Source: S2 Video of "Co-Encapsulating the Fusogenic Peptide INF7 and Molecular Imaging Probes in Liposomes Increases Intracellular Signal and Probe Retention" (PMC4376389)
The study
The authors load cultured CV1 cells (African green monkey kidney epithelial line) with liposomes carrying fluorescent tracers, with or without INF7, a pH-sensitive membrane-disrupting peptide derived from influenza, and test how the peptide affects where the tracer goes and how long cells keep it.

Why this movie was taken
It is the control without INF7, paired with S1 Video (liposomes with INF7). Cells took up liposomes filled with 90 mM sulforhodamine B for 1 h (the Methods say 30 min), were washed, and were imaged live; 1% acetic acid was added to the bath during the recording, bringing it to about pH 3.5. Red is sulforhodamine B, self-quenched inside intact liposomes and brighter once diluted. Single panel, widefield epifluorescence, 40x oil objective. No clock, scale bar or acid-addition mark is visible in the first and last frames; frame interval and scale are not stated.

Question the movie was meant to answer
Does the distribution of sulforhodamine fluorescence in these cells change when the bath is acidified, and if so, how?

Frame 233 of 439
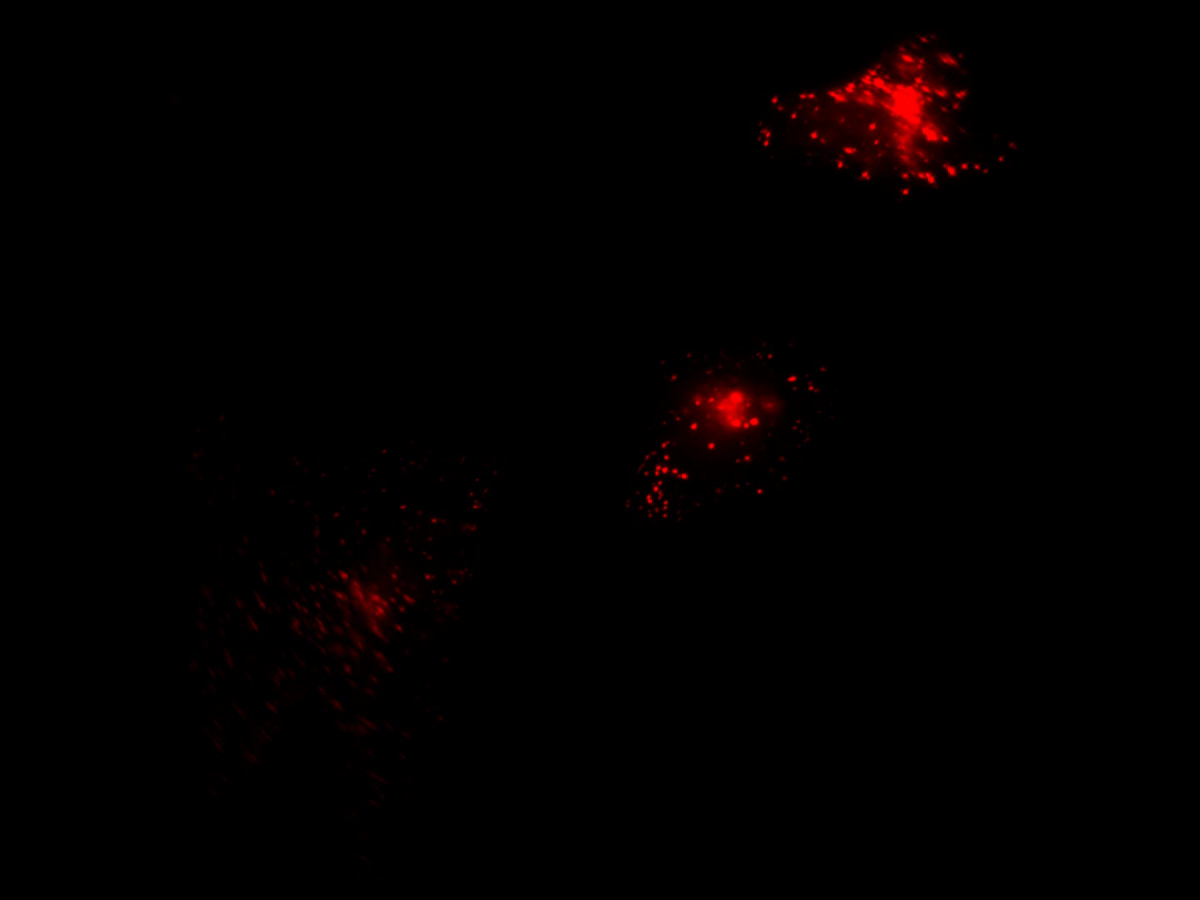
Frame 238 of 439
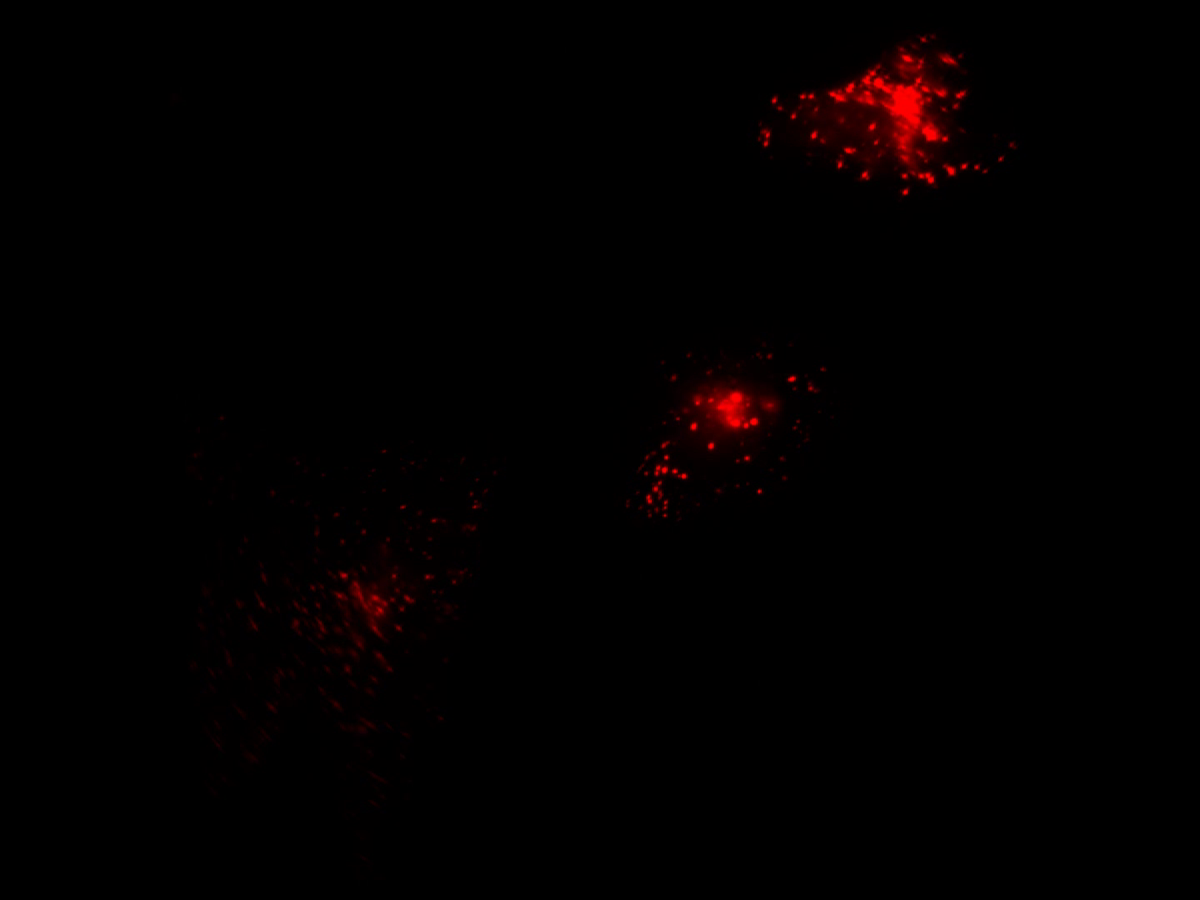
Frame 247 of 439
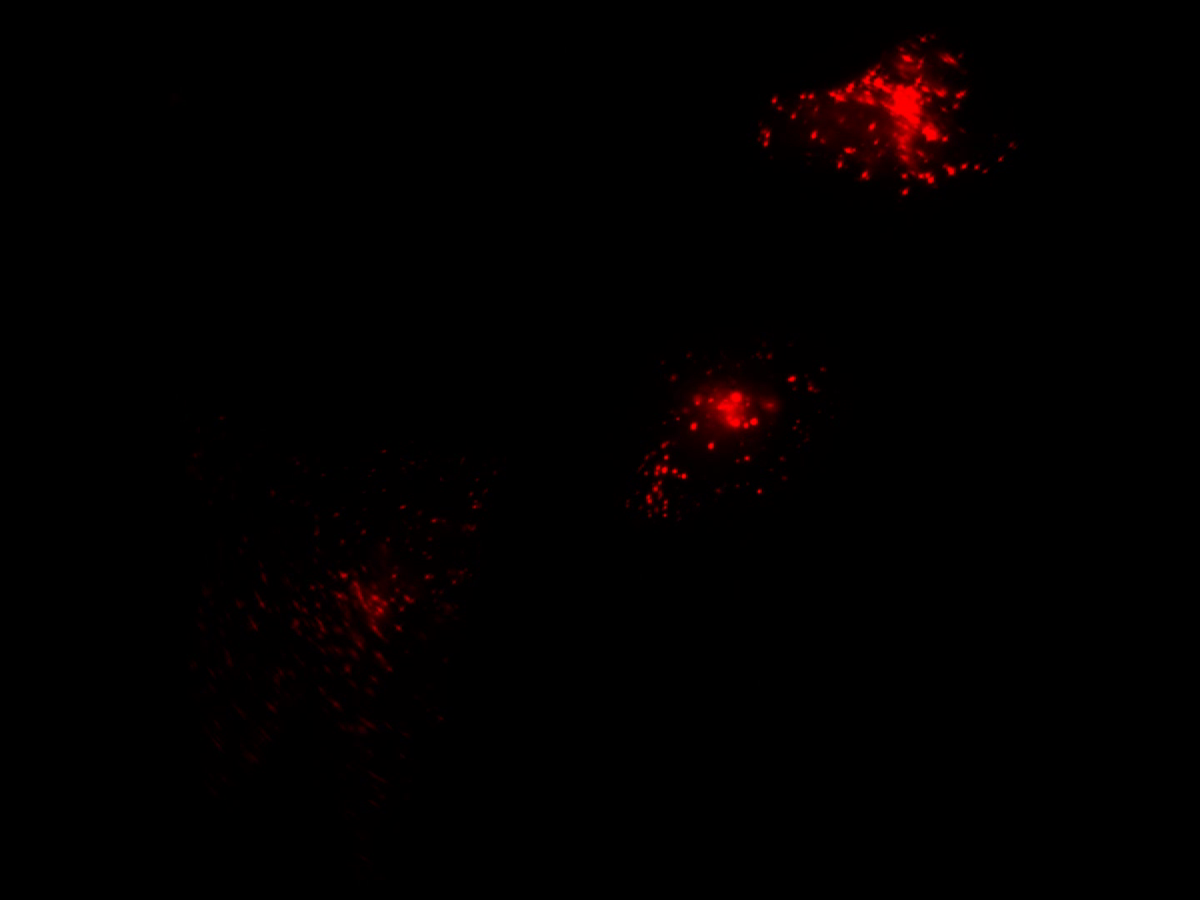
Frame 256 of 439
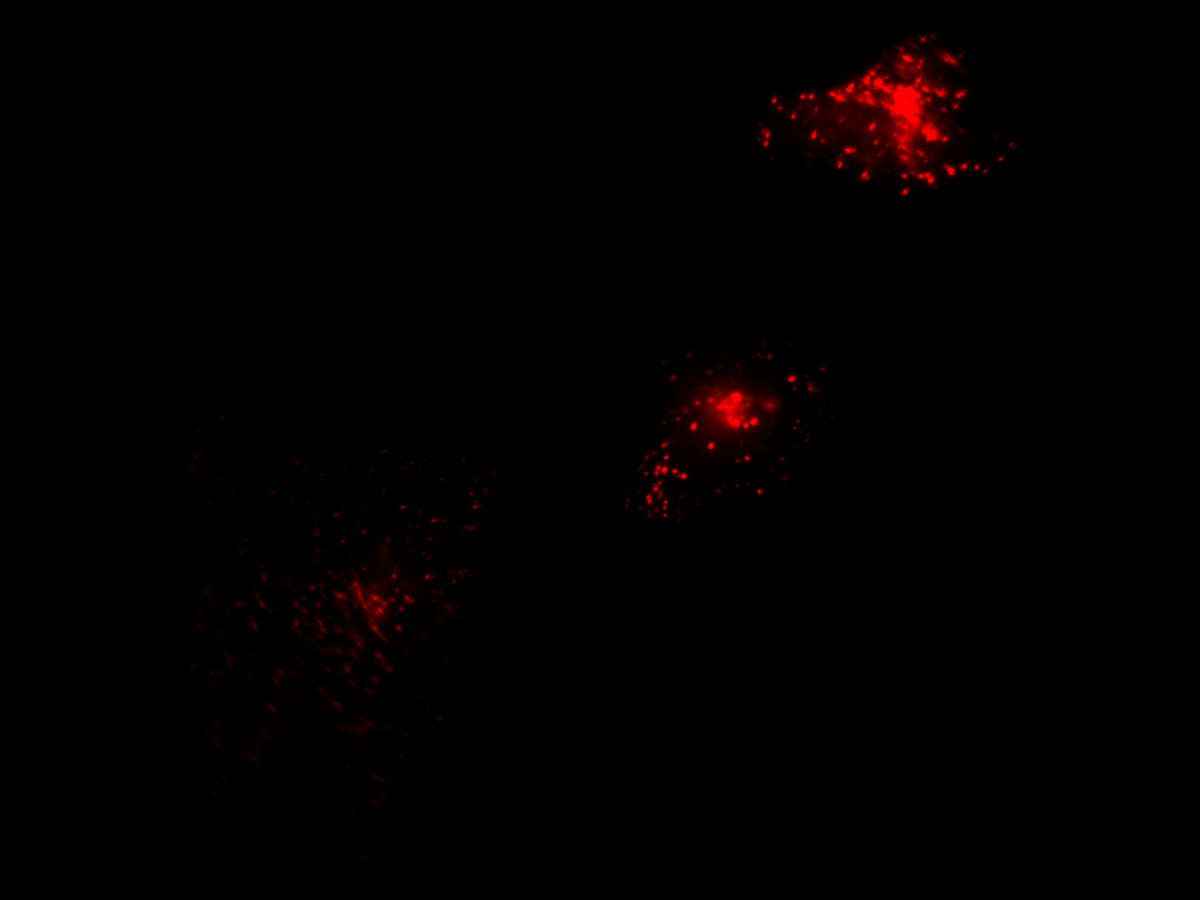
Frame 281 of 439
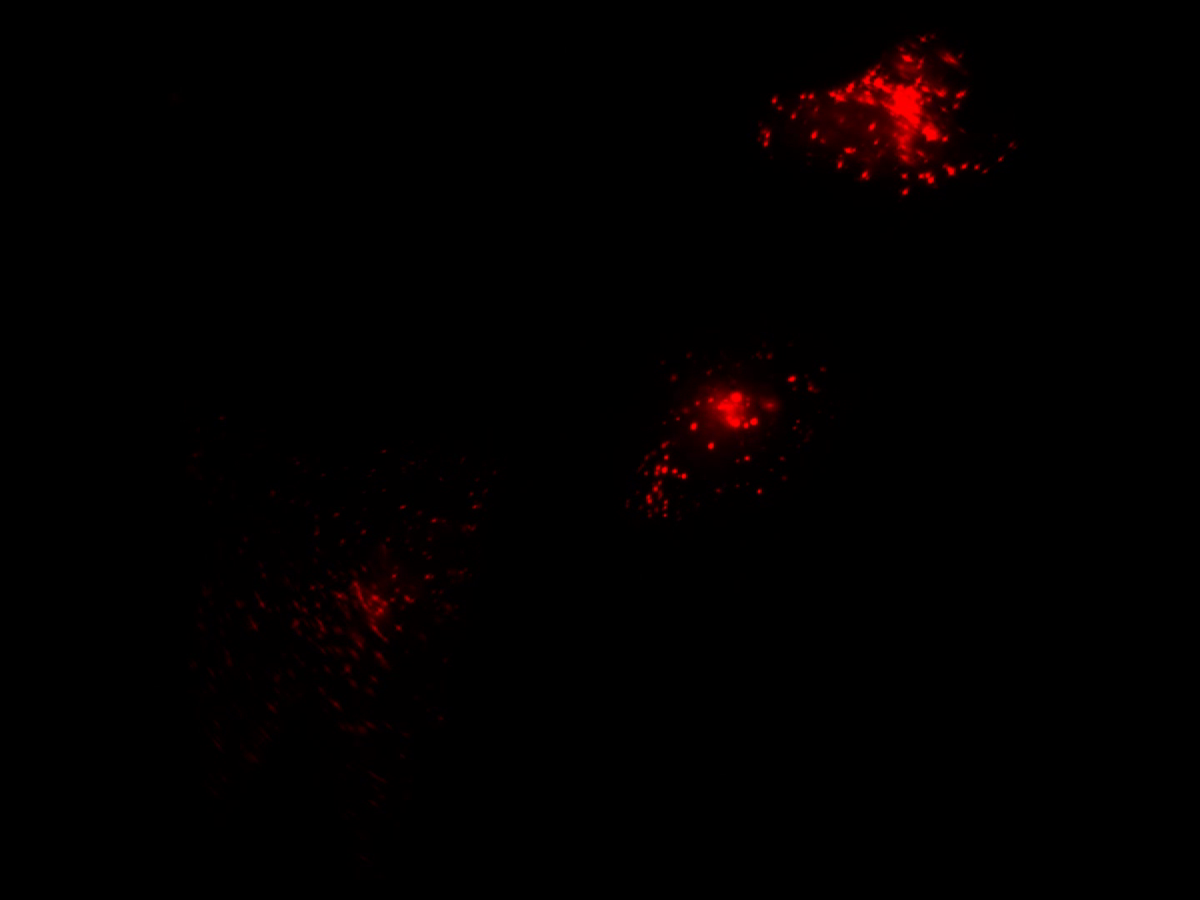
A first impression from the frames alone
Single dye-loaded compartments empty abruptly and asynchronously without INF7. Seen, according to the notes' frame-by-frame tracking: about ten of some 380 followed puncta lose their dye in one or two images while neighbours keep position and brightness, and they do not return after the focus step near 332. The larger losses in the upper and middle cells coincide with a 3-5% rise in diffuse signal in that cell. Inference: individual endosomal or lysosomal membranes fail in an all-or-none way under acid or osmotic stress. The control would then have a low, heterogeneous background of peptide-independent release, which a cell-averaged reading would miss.

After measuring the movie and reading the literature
Single dye-filled compartments burst without the peptide
In one movie of three acid-treated cells given no membrane-breaking peptide, 11 of about 310 dye-filled compartments suddenly lost most of their dye at different times, and in two cells at one moment each the surrounding cell brightened around the lost spot.

What cannot be said comes first. There is no movie without acid and no second movie without peptide, and before acid the vesicles move so much that apparent losses and gains are equal (85 and 78). So this movie cannot show that acid causes what follows.

What is seen: after acidification vesicle movement almost stops. Between frames ~233 and ~310, 11 of about 310 dye-filled compartments lose most of their signal, mostly within one or two images, while close neighbours stay as they were. They are 2 of 95 in the upper cell, 3 of 70 in the middle cell and 6 of 135 in the lower cell. None returns after the image shift at 332. Some leave a faint residue, so 'all-or-none' is approximate. A detector compared with the movie run backwards finds 10 losses against 2 gains at 3-4 pixels (p=0.02), but only 6 against 2 at 6 pixels (p=0.14). The statistic is modest; the images of individual spots carry the claim.

Does the dye reach the cytosol? I tested three moments. At 233, in the upper cell, one spot vanishes and the cell brightens by 3.9%, of which about 1.4% is shared with the other cells. The rise is concentrated around the lost spot more than at any of 37 other image steps, and the best of 290 trial centres lies 4 pixels from it. At 256, two spots vanish in the middle cell; the rise again ranks first of 38, though its profile is not smooth. At 269 the test came out against release: last of 38. Thus cytosolic release is supported for 3 of the 11 puncta; for the other eight, including all six in the dim lower cell, it is untested or negative, and release outside the cell remains possible.

The reader's observation stands. The cause, membrane rupture by acid or osmotic stress, is inference. Light damage is a serious rival, since rhodamine-loaded endosomes burst singly under excitation when carried by TAT (PMC3056768).

The paper's text reports no change in this control, yet its Fig. 4B plots a fall to ~0.88 in SD/mean. Much of that fall is a gradual diffuse rise from ~197, before the first single loss, so single losses explain only part. With peptide, 390 of 501 puncta are lost; the control background, ~4%, does not threaten the conclusion.

Sudden, sparse emptying of endosomes is already known from light, drugs and nanoparticles. What is left is a small caution about this control. A galectin reporter with no-acid, light-matched cells would decide the cause.

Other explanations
Light-driven rupture: ~40% alone or combined; not excluded. For: TMR-TAT-loaded endosomes burst individually under excitation (PMC3056768). Against light dose alone: the 11 losses fall in ~233-310 and the detector at 3-4 px finds none later; but that window was chosen after seeing the data and decay of a susceptible subset would look the same.

Movement out of focus or sideways: ~10%. Against: motion nearly stops after acid (image difference ~0.3 before, ~0.05 after), neighbours hold, no return after 332, and it cannot produce the localised rise at 233 and 256. For: the excess at 6 px tolerance is not significant, so a small jump onto a bright neighbour is not formally excluded for every event.

Release outside the cell by fusion with the plasma membrane: ~20% for the lower-cell events and the one at 172,913 (269), where no localised rise was seen; ~3% for 233.

Codec artefact: <5% for the 11; likely contributes to the two uncounted dim spots. Shared rises of 1.3-1.5% at 233 could be illumination or codec.

Bleaching: <3%; losses are sudden and local.

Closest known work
Nearest opened: PMC3056768 (passages). Excitation of cells holding TMR-TAT releases dye from individual endosomes within hundreds of ms, spreading through the cell. Same: sudden single-endosome release of a rhodamine. Different: photosensitising peptide, strong light, most endosomes, no acid bath.

PMC12217163 (opened, passages): siRNA lost within 10 s from a subset of single galectin-9-marked endosomes, incompletely. Same: abrupt, sparse, partial residue. Different: lipid nanoparticles, damage marker.

PMC7156650 (opened, passages): drugs damage single vesicles, ~1-3 galectin-9 events per cell per hour.

PMC4669836 (opened, passages): states that acetate causes lysosomal membrane permeabilization and cathepsin D release in colorectal cancer cells; not single vesicles, not pH 3.5.

PMC10459729 (opened, passages): acridine-orange lysosomes leak under blue light.

PMC4979493: opened, no match for my terms. PMC7793540, PMC4482072, PMC4764948: search output only.

Left as new: only the setting, a sparse step-like loss (11 of ~310) in the no-peptide control of an acid-bath assay.

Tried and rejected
Loose step detection: dominated by 2-5 grey-level spots, many gains; rejected. Pre-acid rate: swamped by movement. Detector at 5-6 px: excess not significant, kept as a limit. Whole-cell sums: disturbed by shifts at 238 and 332, replaced by puncta-free pixels. Release into the cytosol at 269: failed both tests. Mass balance in the lower cell: too dim, not attempted as evidence. Lost spots being the brightest: no, they lie at about the 46th-90th percentile of amplitude. A lag between acid and first loss: not claimed, too few events.

